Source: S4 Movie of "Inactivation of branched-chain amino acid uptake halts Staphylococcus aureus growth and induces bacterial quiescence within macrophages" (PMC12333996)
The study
The authors infect human macrophages and epithelial cells with S. aureus, either wild type or mutants in branched-chain amino acid uptake or synthesis, and follow the bacteria inside the cells.

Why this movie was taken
It shows the wild-type strain (JE2) in a cell type that is not a professional phagocyte; a companion movie shows the brnQ1 transporter mutant. The host cells are 16HBE14o- immortalized human bronchial epithelial cells, all expressing the reporter YFP-CWT (yellow), which gathers on bacteria, as bright accumulations or rings, if they get out of the phagosome. The bacteria express mRFP (red). The paper does not explain the grey channel. One panel, live confocal time-lapse; the clock gives hours post-infection (hpi), 2.4 to 22.8, about 13 min per frame by that clock (the methods say 30 min). Scale bar 50 µm. The strain is not labelled in the frames; it is taken from the caption and file order.

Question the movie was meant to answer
Where are the bacteria relative to the escape marker over time, does their number change, and what happens to the host cells?

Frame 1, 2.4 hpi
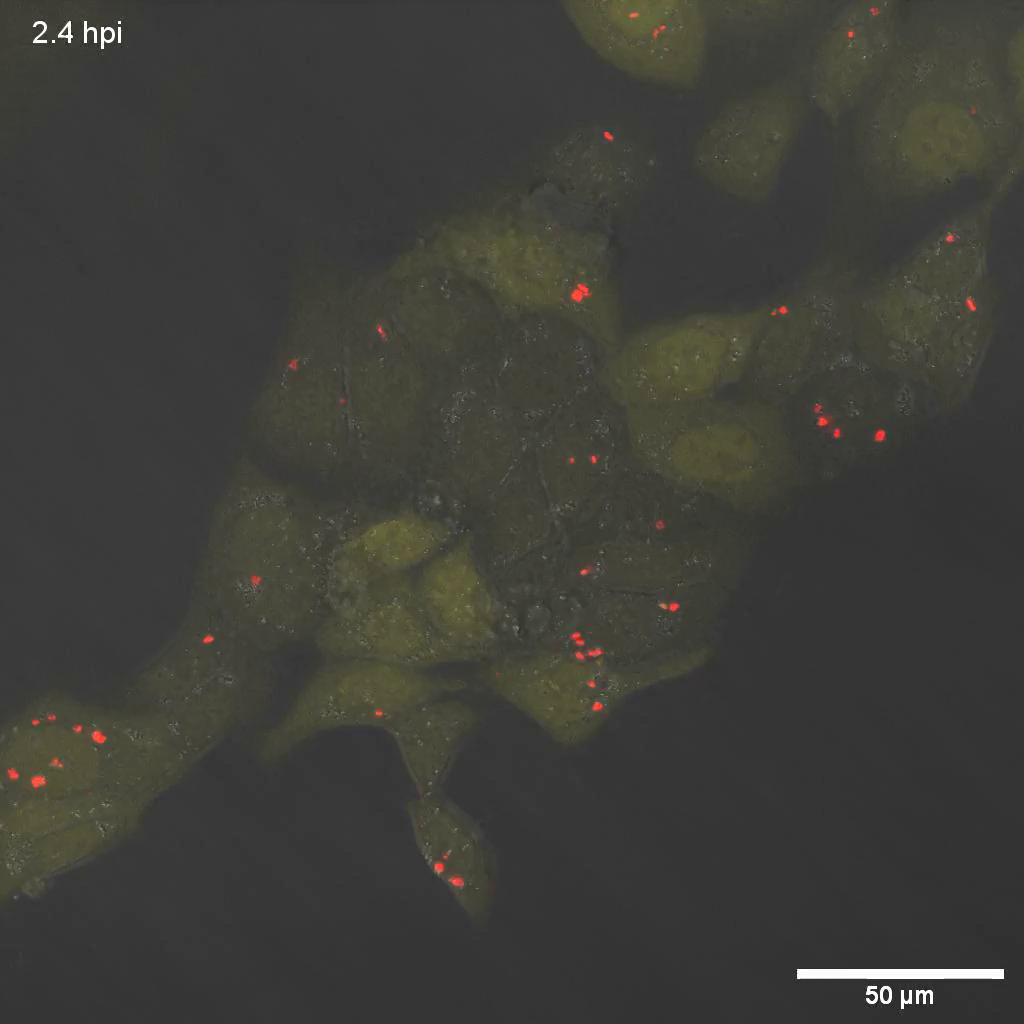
These bronchial epithelial cells do not hunt bacteria, but they can take up *S. aureus*: in other work, bacterial adhesins bridge through fibronectin to host integrins, and the cell engulfs the bound cocci into a phagosome. There the bacteria meet acid, enzymes and limited nutrients. Some stay and may survive, while others rupture the membrane, with toxins such as phenol-soluble modulins implicated, and reach the nutrient-rich cytosol. YFP-CWT, a staphylococcal wall-binding domain made in the host cytosol, can coat bacteria only once that barrier is breached. The movie therefore tests whether wild-type bacteria, with branched-chain amino acid uptake intact, escape, multiply and harm the host.

At 2.4 hpi the infection is at a low-burden stage. Most host cells are spread and joined in a patch with smooth margins, and many hold no visible bacteria or only a few mRFP spots. At roughly 2–3 µm, most spots are probably one to a few cocci; larger ones are small clusters. YFP-CWT remains diffuse through cytoplasm and some nuclei, at levels that vary between cells, so most bacteria are probably still enclosed, although weak expressers could hide escape. One small YFP-CWT accumulation beside bacteria in the lower part of the patch may mark an early breach.

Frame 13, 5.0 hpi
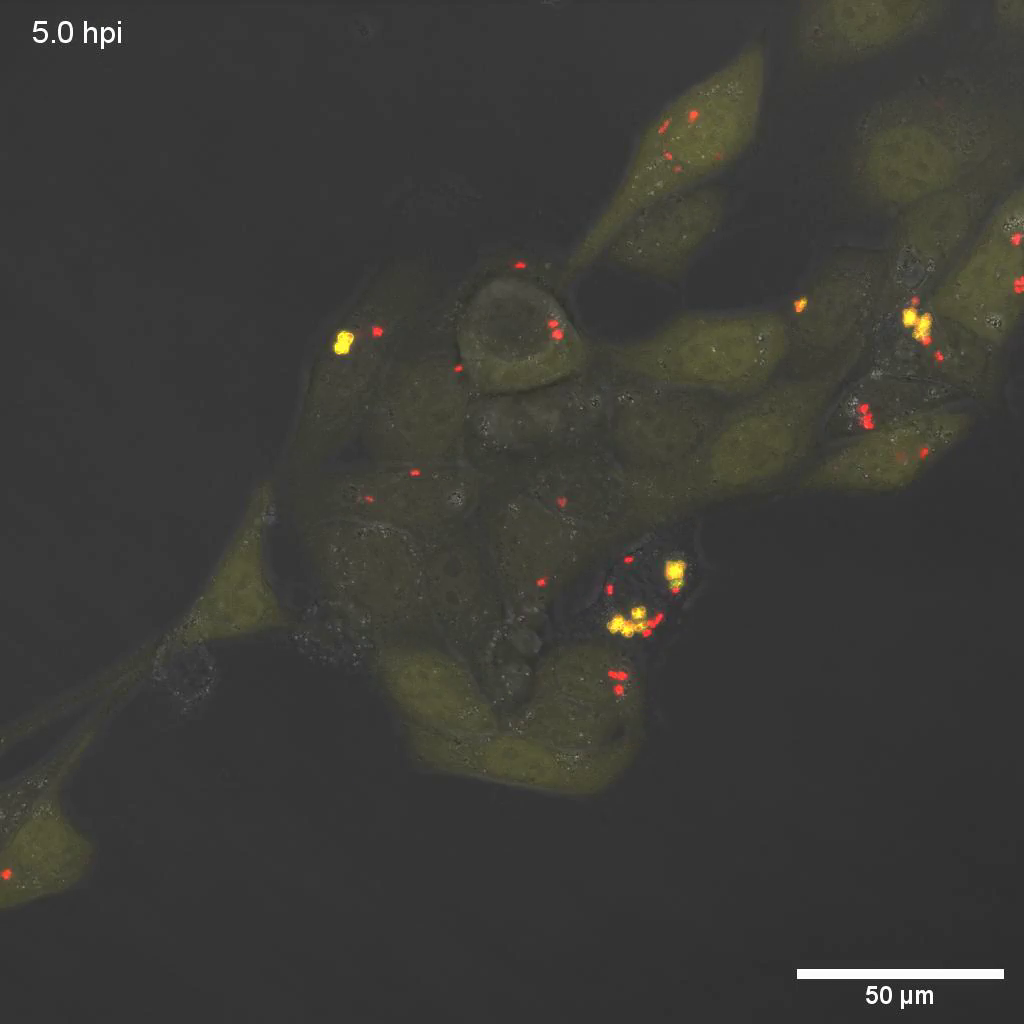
Some *S. aureus* are now breaching their phagosomes, and escape seems to be decided vacuole by vacuole. From about 2.6 hpi, YFP-CWT gathers on bacteria in several separate cells, and one early site was in the region of the possible breach at 2.4 hpi, which strengthens that reading. In the cell at the patch's lower right edge, strongly coated clusters sit beside uncoated mRFP bacteria, so one cytoplasm probably holds both escaped and enclosed populations. That cell's diffuse YFP is very dim; it started dim, but bacterial walls may also be soaking up the reporter.

The coated clusters enlarge from small spots into lobed groups about 5 µm across, while most uncoated spots stay small. This suggests replication after escape, although accumulating reporter also makes clusters look bigger.

Most host cells remain spread and motile. One has rounded up since about 2.8 hpi, which could be division or injury, and granular, YFP-poor bodies at the patch's lower left margin may be dying cells.

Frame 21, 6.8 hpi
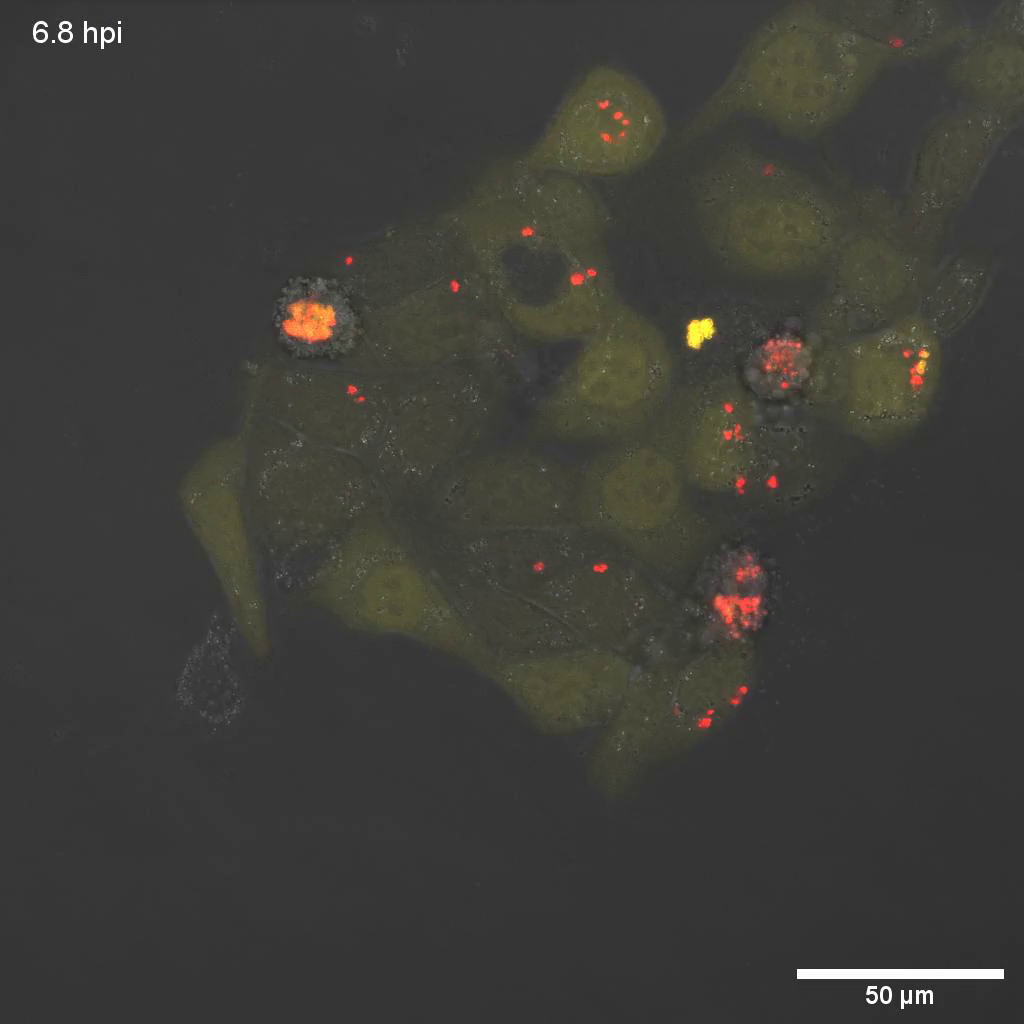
The cells whose *S. aureus* escaped earliest are now dying, in the order breach, bacterial growth, host collapse. The host cells at the lower right and right of the patch shrink into granular, blebbed bodies by about 5.7 hpi, and the one at the upper left follows from about 5.9 hpi. Its bacterial cluster widens from about 6 to 12 µm between 5.0 and 6.8 hpi, a fourfold gain in area that supports cytosolic replication, while neighbours with only small, uncoated groups stay spread. In other work with the same strain and bronchial cell line, the secreted protease staphopain A contributes to host death after escape (PMC8443034), so toxin action as well as bacterial bulk could explain the collapse.

In the collapsed cells, YFP-CWT fades relative to mRFP. New bacterial walls probably outstrip a limited reporter pool, and leaky host membranes may release the rest, so an uncoated bacterium in a dead cell need not be enclosed. Escape continues elsewhere: a coated cluster near the right-hand corpse grows, and another cell gains partial coating from about 6.3 hpi.

The supposedly rounded cell now looks spread around a YFP-free cavity, possibly a large vacuole, so division is unlikely.

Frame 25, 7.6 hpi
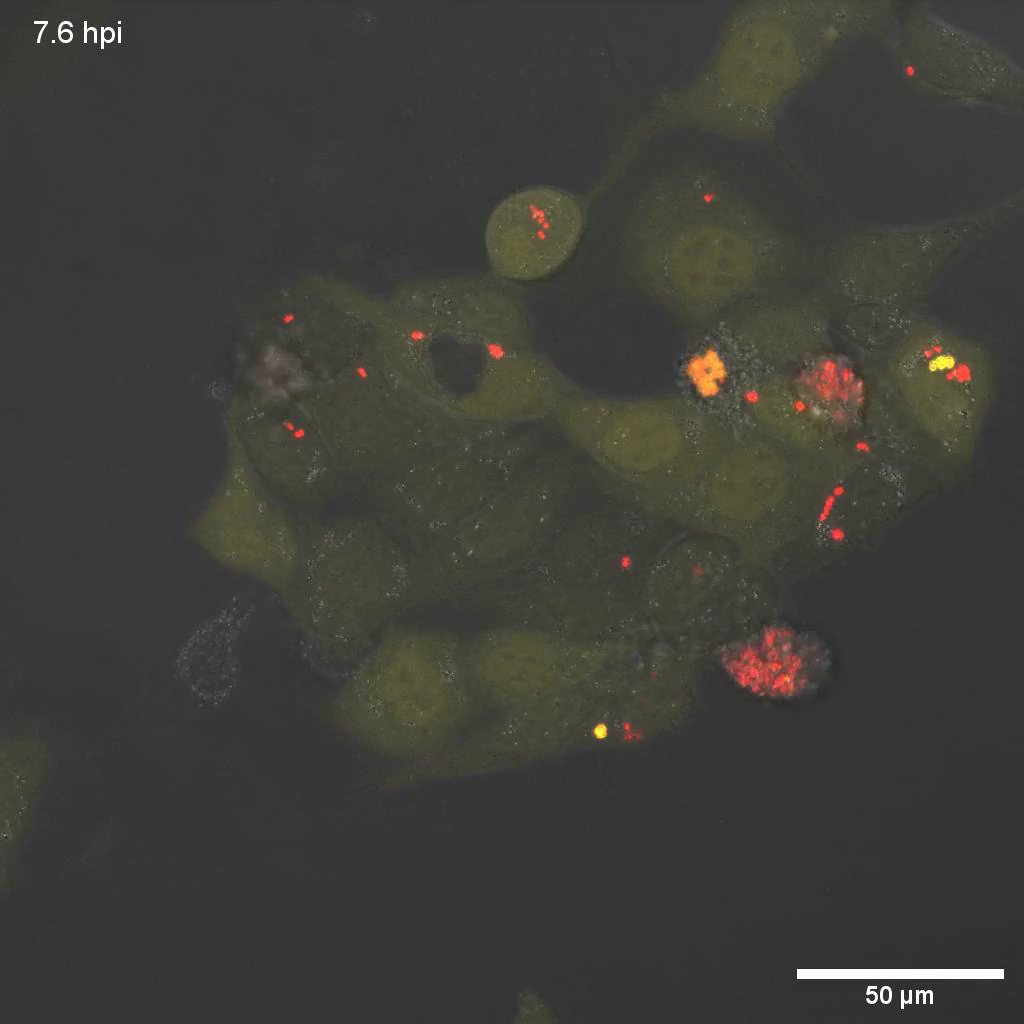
The sequence of breach, growth and collapse now repeats in a further epithelial cell. The host around the heavily coated cluster beside the right-hand corpse contracts into a granular body from about 7.2 hpi, and YFP-CWT then weakens relative to mRFP on that cluster. This fits leaking or diluted reporter, as proposed for the first corpses.

Escape also continues. A bacterial spot in a lower-margin cell gains strong coating at about 7.4 hpi beside uncoated neighbours, and in the right-edge cell the coated group brightens and enlarges while that host stays spread. Breach therefore precedes visible injury.

Bacteria now fill much of the lower-right corpse, about 20 µm across, so dead cells probably still support growth, although the mass also shifts through focus. The upper-left corpse abruptly loses its bacterial signal by 7.2 hpi, more likely by leaving focus or shedding bacteria than by their killing.

One cell with only uncoated bacteria rounds up by 7.6 hpi; mitosis or early injury could explain it.

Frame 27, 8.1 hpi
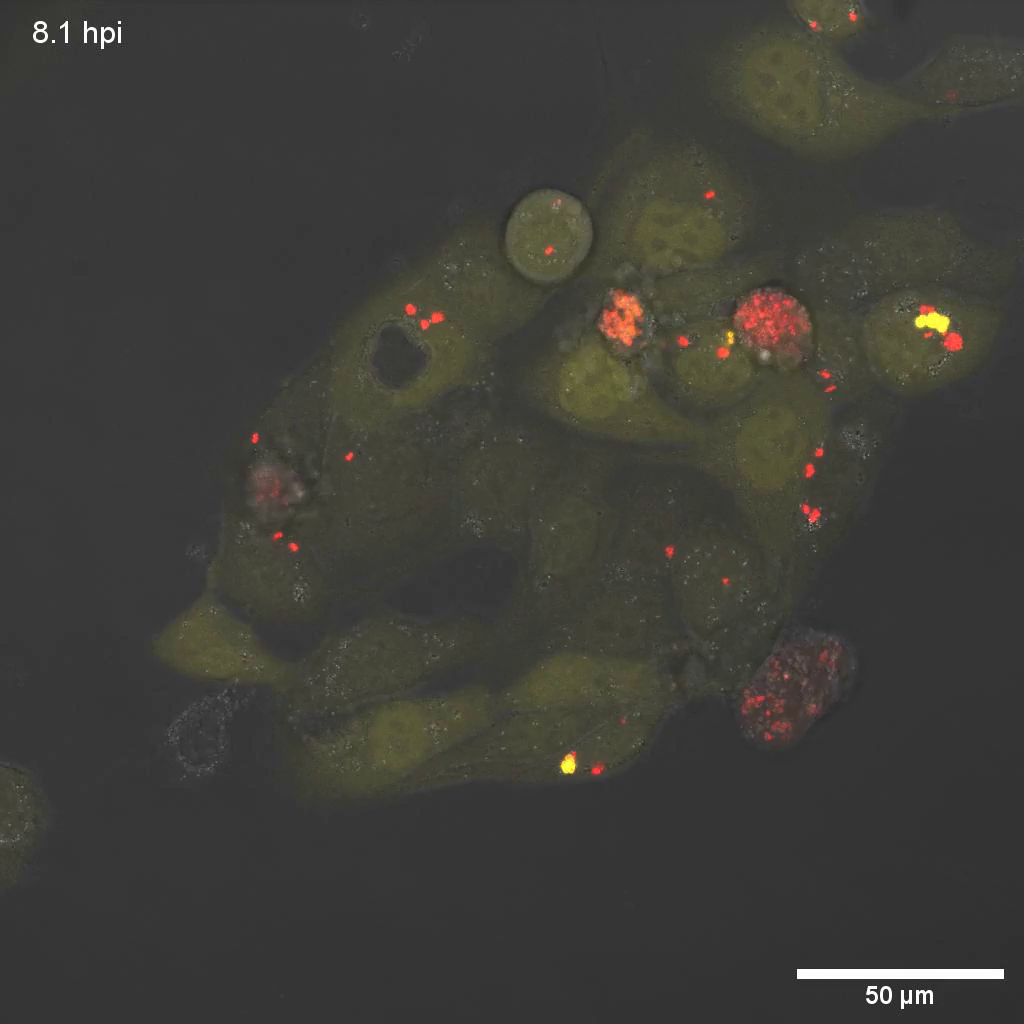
Escape from the phagosome reaches another epithelial cell, while bacteria that are already coated keep growing. In the living host between the two upper-right corpses, a small YFP-CWT spot appears by 8.1 hpi beside bacteria that remain uncoated, again suggesting that vacuoles in one cell fail independently. The coated group in the right-edge cell enlarges and its lobes merge, and the lower-margin group widens slightly. Both hosts stay spread, so cytosolic bacteria have been tolerated for about 40 minutes in the lower-margin cell and nearly two hours in the right-edge cell.

In the left-hand upper corpse, mRFP increasingly dominates YFP-CWT, consistent with reporter dilution or loss. Its neighbour rounds into a body about 18 µm wide, packed with bacteria.

The lower-right corpse swells, and its packed mRFP breaks into clumps within a faint, diffuse mRFP haze. Cocci may be loosening inside a ballooning envelope, or some may be bursting and freeing their mRFP; a focus shift is also possible.

The upper-left corpse's mRFP returns at 7.8 hpi, so its earlier loss was mostly focus, not shedding.

The rounded cell stays smooth, with evenly spread YFP, favouring mitosis over lysis, but it has not divided.

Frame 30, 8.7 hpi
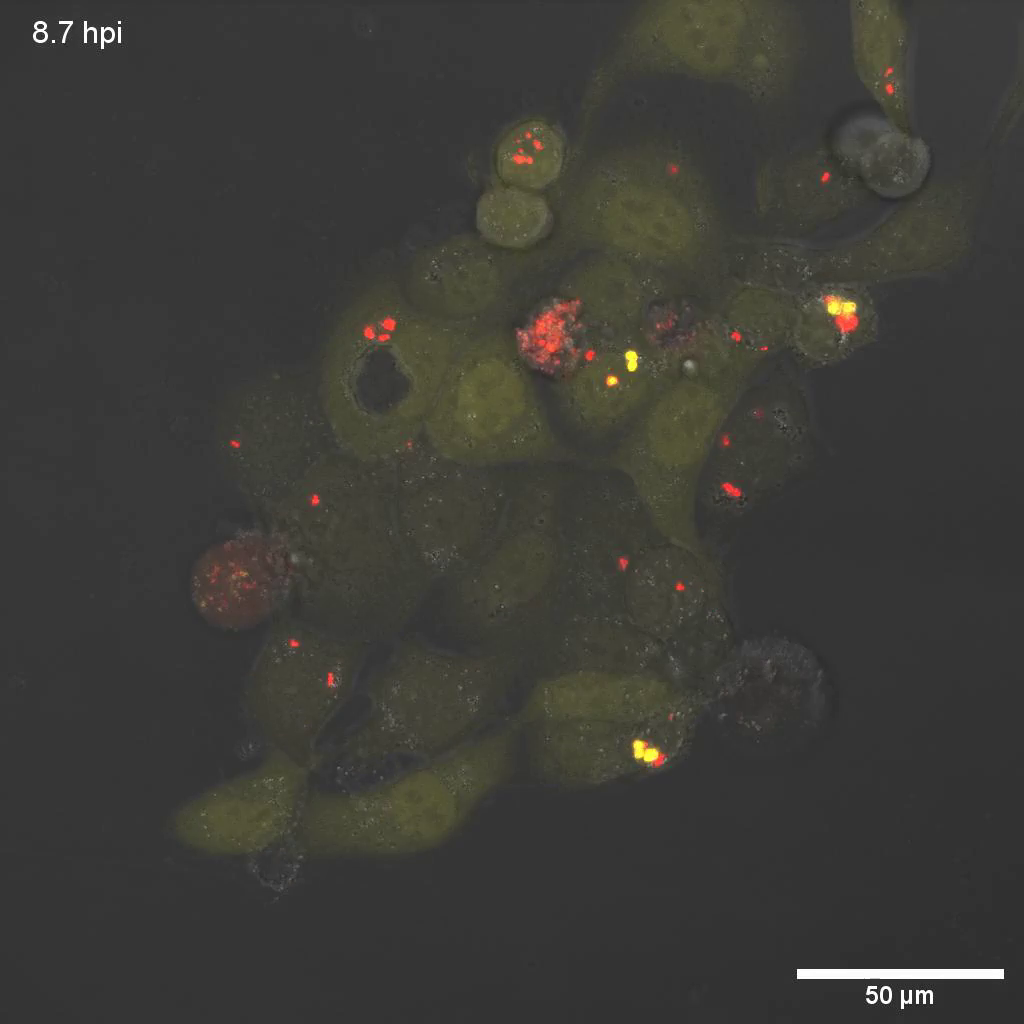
The rounded epithelial cell completes mitosis despite carrying *S. aureus*. It splits with a blebbing surface at 8.3 hpi, typical of cytokinesis, and two smooth daughters remain by 8.7 hpi. Uncoated bacteria are visible in only one daughter, so division may share out enclosed bacteria unevenly, though the other's could lie out of focus.

Escape advances within the living cell between the upper-right corpses. Its first site gains strong YFP-CWT by 8.3 hpi and enlarges, then a second, previously uncoated group becomes coated at 8.7 hpi. The right-edge host now contracts from about 30 to under 20 µm and turns granular by 8.5–8.7 hpi, while its cluster stays coated. Shrinkage therefore precedes reporter loss here. The lower-margin coated group also grows, but its host remains spread.

The first corpses are losing their bacteria. In the ballooned lower-right one, mRFP becomes a faint, even haze at 8.3 hpi and is gone by 8.5 hpi, and the right-hand upper one fades to traces, while cocci in nearby living cells stay sharp. The upper-left corpse swells into a smooth sphere about 20 µm wide filled with diffuse mRFP, as if its cocci were bursting inside the envelope. In similar assays lysostaphin, which lyses staphylococci, stays in the imaging medium (PMC7773986); whether it did here is unknown. Shedding, or corpses lifting out of focus, could contribute.

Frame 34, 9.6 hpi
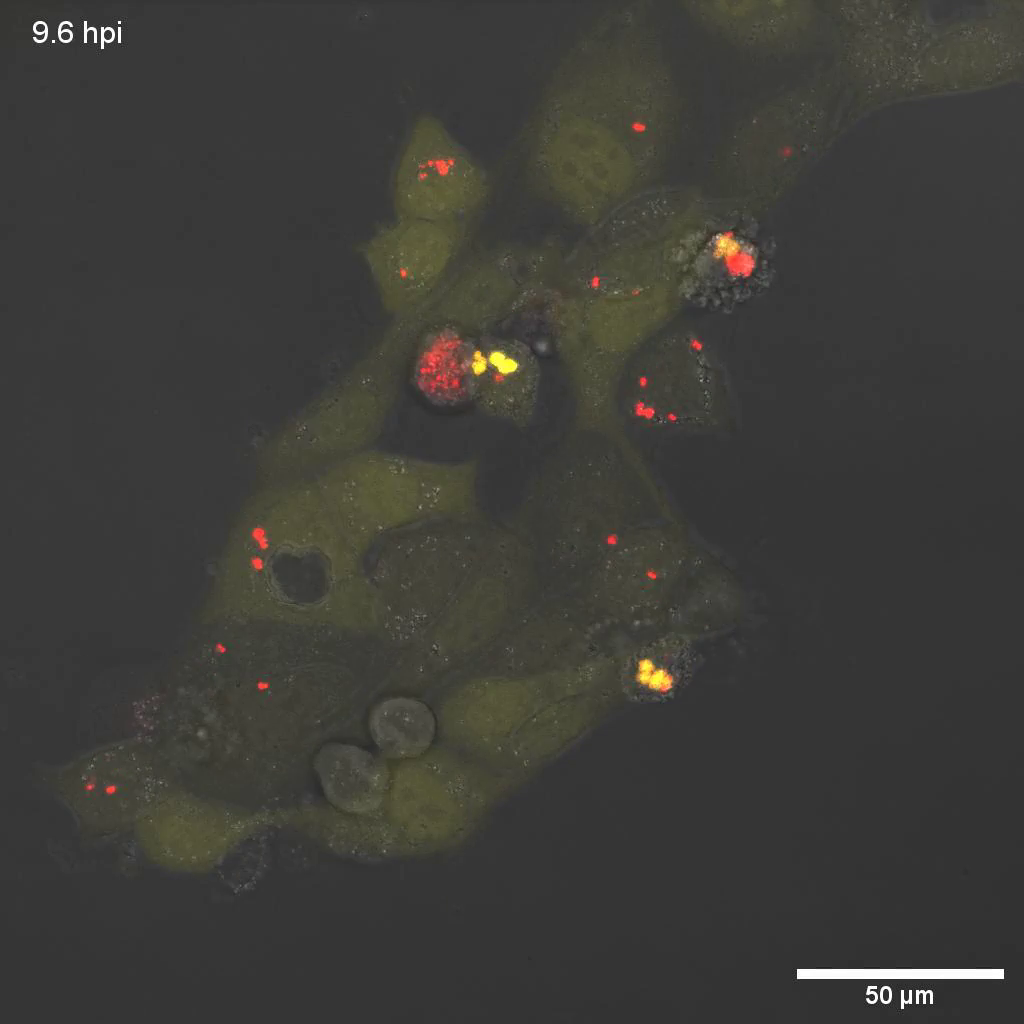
Escaped *S. aureus* now bring down two more epithelial cells. The lower-margin host, first strongly coated at 7.4 hpi, contracts into a granular body by 9.4 hpi, so it tolerated cytosolic bacteria for about two hours. In the host between the upper-right corpses, the main coated group widens from about 5 to 7 µm and a third becomes coated at 9.2 hpi. That host looks smaller, dimmer and granular by 9.6 hpi, roughly 1.5 hours after its first breach. Its second group loses most of its coating, so without coating a bacterium is not necessarily enclosed; growth and competition for reporter may explain this, or focus.

The right-edge host is now a blebbed corpse, and YFP-CWT fades on its cluster only after collapse, again favouring leakage or dilution.

The upper-left corpse empties. It shows a few YFP-CWT-rich specks in a diffuse mRFP haze at 8.9 hpi and loses nearly all mRFP by 9.4 hpi, consistent with bacterial lysis leaving wall remnants, although loss from the plane remains possible.

Cells without visible escape fare better. The earlier daughters respread, and bacteria seen in the second one from 8.9 hpi correct the suggestion that only one inherited them. Another cell, with no visible bacteria, rounds up, shows a probable metaphase plate at 9.4 hpi and divides by 9.6 hpi.

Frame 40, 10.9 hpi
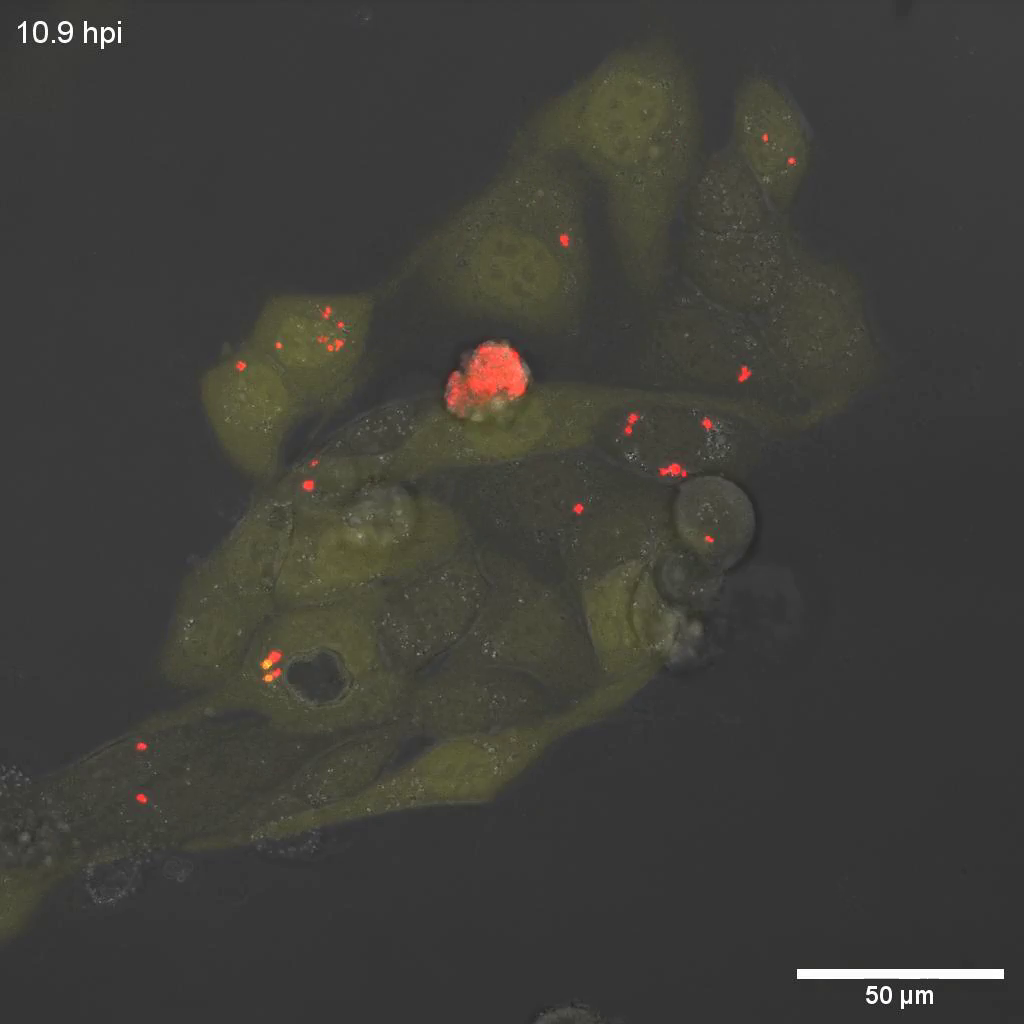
Dead epithelial cells again serve as growth sites for *S. aureus*, while living neighbours close over the losses. In the former right-edge host, now a corpse, the mRFP mass expands from about 10 to 20 µm, mostly after 10.1 hpi, as YFP-CWT fades. New walls probably outnumber the remaining reporter, although the mass's brief dimming at 9.8–10.1 hpi shows that focus contributes.

Replication may not always need escape. In a YFP-expressing cell below the patch, in view from 10.1 hpi, a dense mRFP mass about 9 µm across stays uncoated beside a strongly coated cluster. Reporter is still available there, so these bacteria probably multiplied in a vacuole that has not opened; replication in phagosomes before escape is known from other work (PMC8013776).

The host between the two upper corpses finishes collapsing by 9.8 hpi, under two hours after its first breach. Neighbouring cells spread into the gap, and by 10.9 hpi its granular remains lie over a YFP-expressing cell. Its bacteria, those of the adjacent left-hand corpse and those of the lower-margin corpse vanish from view, through defocus, shedding or lysis.

Escape continues: bacteria beside the YFP-free cavity gain partial coating at 10.9 hpi in a still-spread host. An infected cell with one uncoated spot rounds smoothly, suggesting mitosis, and the 9.6 hpi daughters have respread.

